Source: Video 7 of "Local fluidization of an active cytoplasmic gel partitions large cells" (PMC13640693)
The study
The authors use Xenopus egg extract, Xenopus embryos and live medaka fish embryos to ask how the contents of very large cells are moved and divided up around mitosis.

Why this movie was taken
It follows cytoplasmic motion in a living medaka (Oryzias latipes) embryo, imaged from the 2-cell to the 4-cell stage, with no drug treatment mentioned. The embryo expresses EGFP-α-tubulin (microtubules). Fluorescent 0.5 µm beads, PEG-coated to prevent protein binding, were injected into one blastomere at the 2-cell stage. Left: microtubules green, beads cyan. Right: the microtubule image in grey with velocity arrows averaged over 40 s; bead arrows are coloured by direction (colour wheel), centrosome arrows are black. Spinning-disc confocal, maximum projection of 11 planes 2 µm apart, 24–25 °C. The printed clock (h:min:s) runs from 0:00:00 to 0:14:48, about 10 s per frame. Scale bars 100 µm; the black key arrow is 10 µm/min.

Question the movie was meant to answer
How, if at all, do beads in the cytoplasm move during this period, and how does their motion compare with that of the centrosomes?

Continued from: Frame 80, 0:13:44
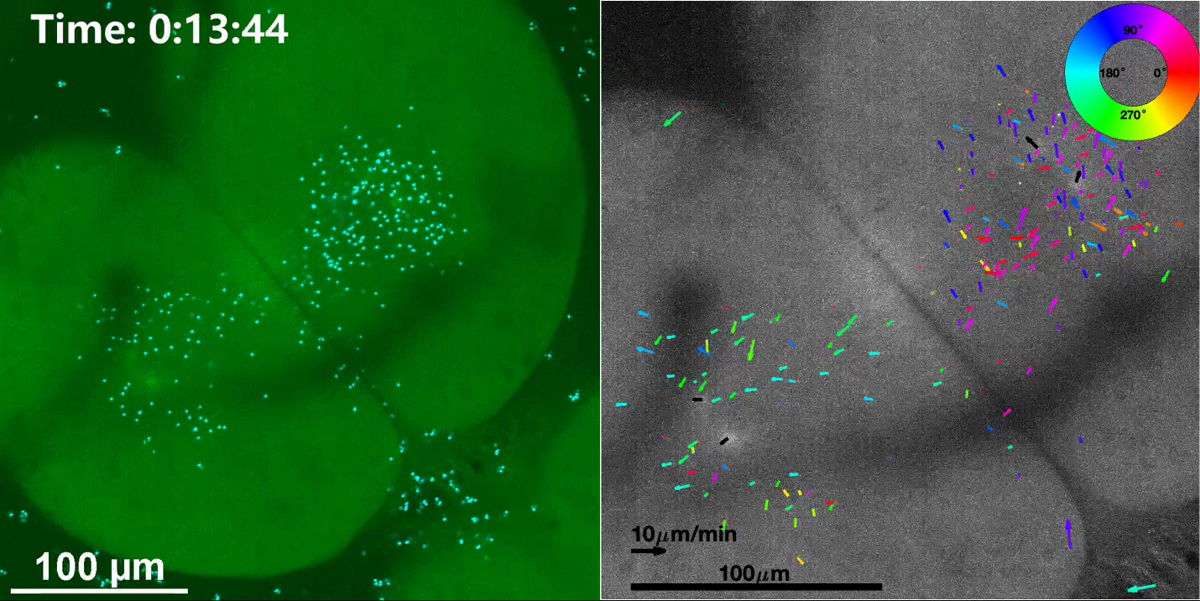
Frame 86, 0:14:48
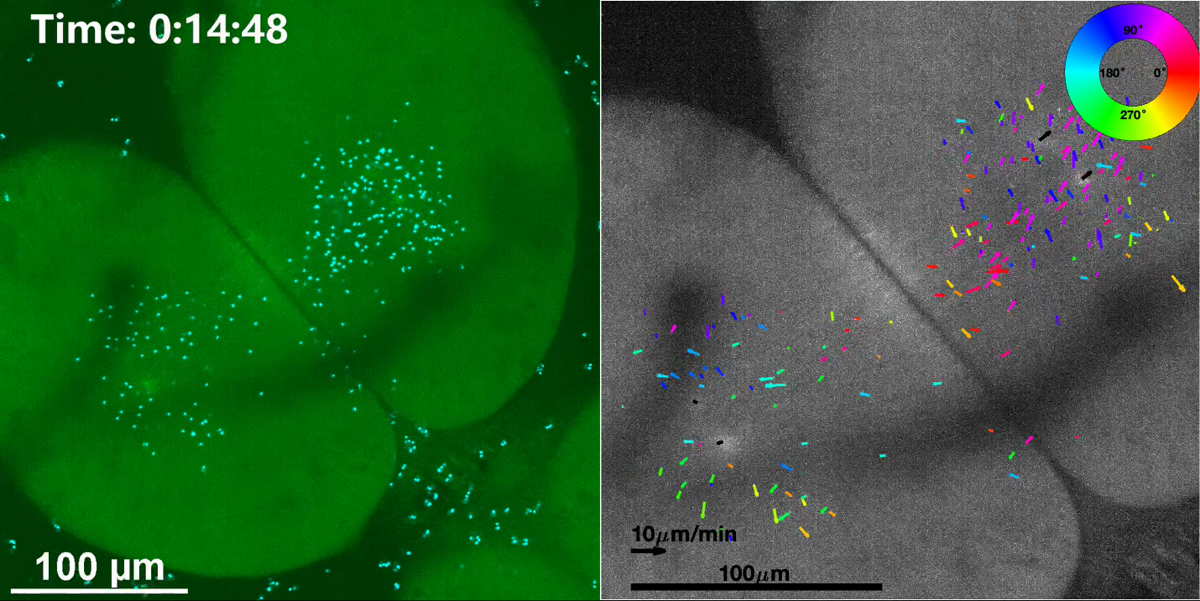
The furrow is now sealing off two daughters, each holding an aster pair and its own beads. The tubulin-poor line lengthens and darkens until it reaches the deepening notch at the outer edge, and tubulin brightens along both its sides, much as it flanked the first cleavage when the movie began. A maximum projection cannot show how deep the cut goes. I see no bead cross it, and the outward stream beside it in the daughter farther from the upper cell edge fades by about 0:14:16.

In that daughter the centrosomes slow to about 2 µm/min or less, yet beads keep spreading, away from the first cleavage on one side of the pair and toward it on the other. With the siblings still only about 20 µm apart, probably the aster is expanding, an early step in partition for the next division.

In the other daughter, the turn away from the first cleavage was brief: both centrosomes head outward again at about 3-4 µm/min, taking the pair midpoints from about 171 to 175 µm. Its beads follow only loosely, at 2-3 µm/min; some beside the furrow slide along it toward the first cleavage, perhaps as ingression reshapes the cell.

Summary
One medaka blastomere divides a very large cytoplasm by moving its two asters apart, each with its surrounding cytoplasm, largely before furrowing. At 0:00:00 a small spindle, in metaphase or anaphase, lies parallel to the first cleavage boundary, its centrosomes about 67 µm apart. They separate at roughly 6-8 µm/min at first, then about 9-11 until 0:04:30, while nearby beads move outward with them. The midzone splits into two lobes by 0:03:17, then fades. Cytoplasm from the first-cleavage side flows between the departing asters, probably replacing what they carry away. Separation then becomes uneven and slows. From 0:07:15-0:07:26 each aster has two tracked centrosomes, which part to about 20 µm, mostly across the old spindle axis. By about 0:11:17 the inflow has ended, beads part to either side, and a notch opens at the first-cleavage side. A tubulin-poor furrow line grows from it, is clear by 0:12:30 and reaches the notched outer edge by 0:14:48, with aster pairs about 175 µm apart. Dynein pulling on growing asters probably drives this, but neither dynein nor individual microtubules are visible.

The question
Beads move outward with the centrosomes, each group following its nearer aster, at similar speeds (beads typically 5-6 µm/min and up to about 8 when fastest; centrosomes about 6-8). Beads ahead and behind both move outward, neither gathering at the centre nor streaming backward past it (0:01:23-0:03:17). The match is imperfect: beads fan out, so the cytoplasm stretches (0:03:17, 0:06:02), the leading centrosomes slightly outrun their beads (0:07:57), and late beads spread while centrosomes slow (0:14:48). In frog extract, organelles, F-actin and even a soluble dye travel with moving asters, which deform like a gel [PMC7759381]; these beads fit that picture in a living embryo. The movie answers how they move clearly, but why only partly. Inert beads suggest that no specific motor attachment is needed; however, without perturbation, aster-coupled cytoplasm cannot be separated from bulk flow carrying both. Few beads sample distant cytoplasm, and diffuse centrosomes are tracked imprecisely.

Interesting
First, beads around the two asters start separately (about 0:00:30 versus 0:00:52-0:01:13); one aster leads from about 0:04:30, and the other matches or passes it from about 0:10:45. Each may be pulled independently by local forces. I am confident of the asymmetry, less so of its cause. Laser-cutting microtubules ahead of one aster, or inhibiting dynein locally, would test this.

Second, asters, midzone and trailing beads all drift away from the first cleavage, the midzone by about 22 µm in the first six minutes, while the cell edge moves only a few µm early on. This flow ends and slightly reverses as the second furrow notches the cell. The asters may have more microtubules, and so more pulling, on the side facing away from that boundary. The drift is fairly certain, its cause a guess. Three-dimensional imaging of aster reach and whole-cell flow, with and without dynein inhibition, would help.

Third, sibling centrosomes part before the furrow appears, and beads near one pair later spread to both sides. Partition for the next division may already be starting. I am confident of the parting, only weakly of partition. Longer imaging with a centriole marker could show whether bead groups predict the 8-cell daughters.

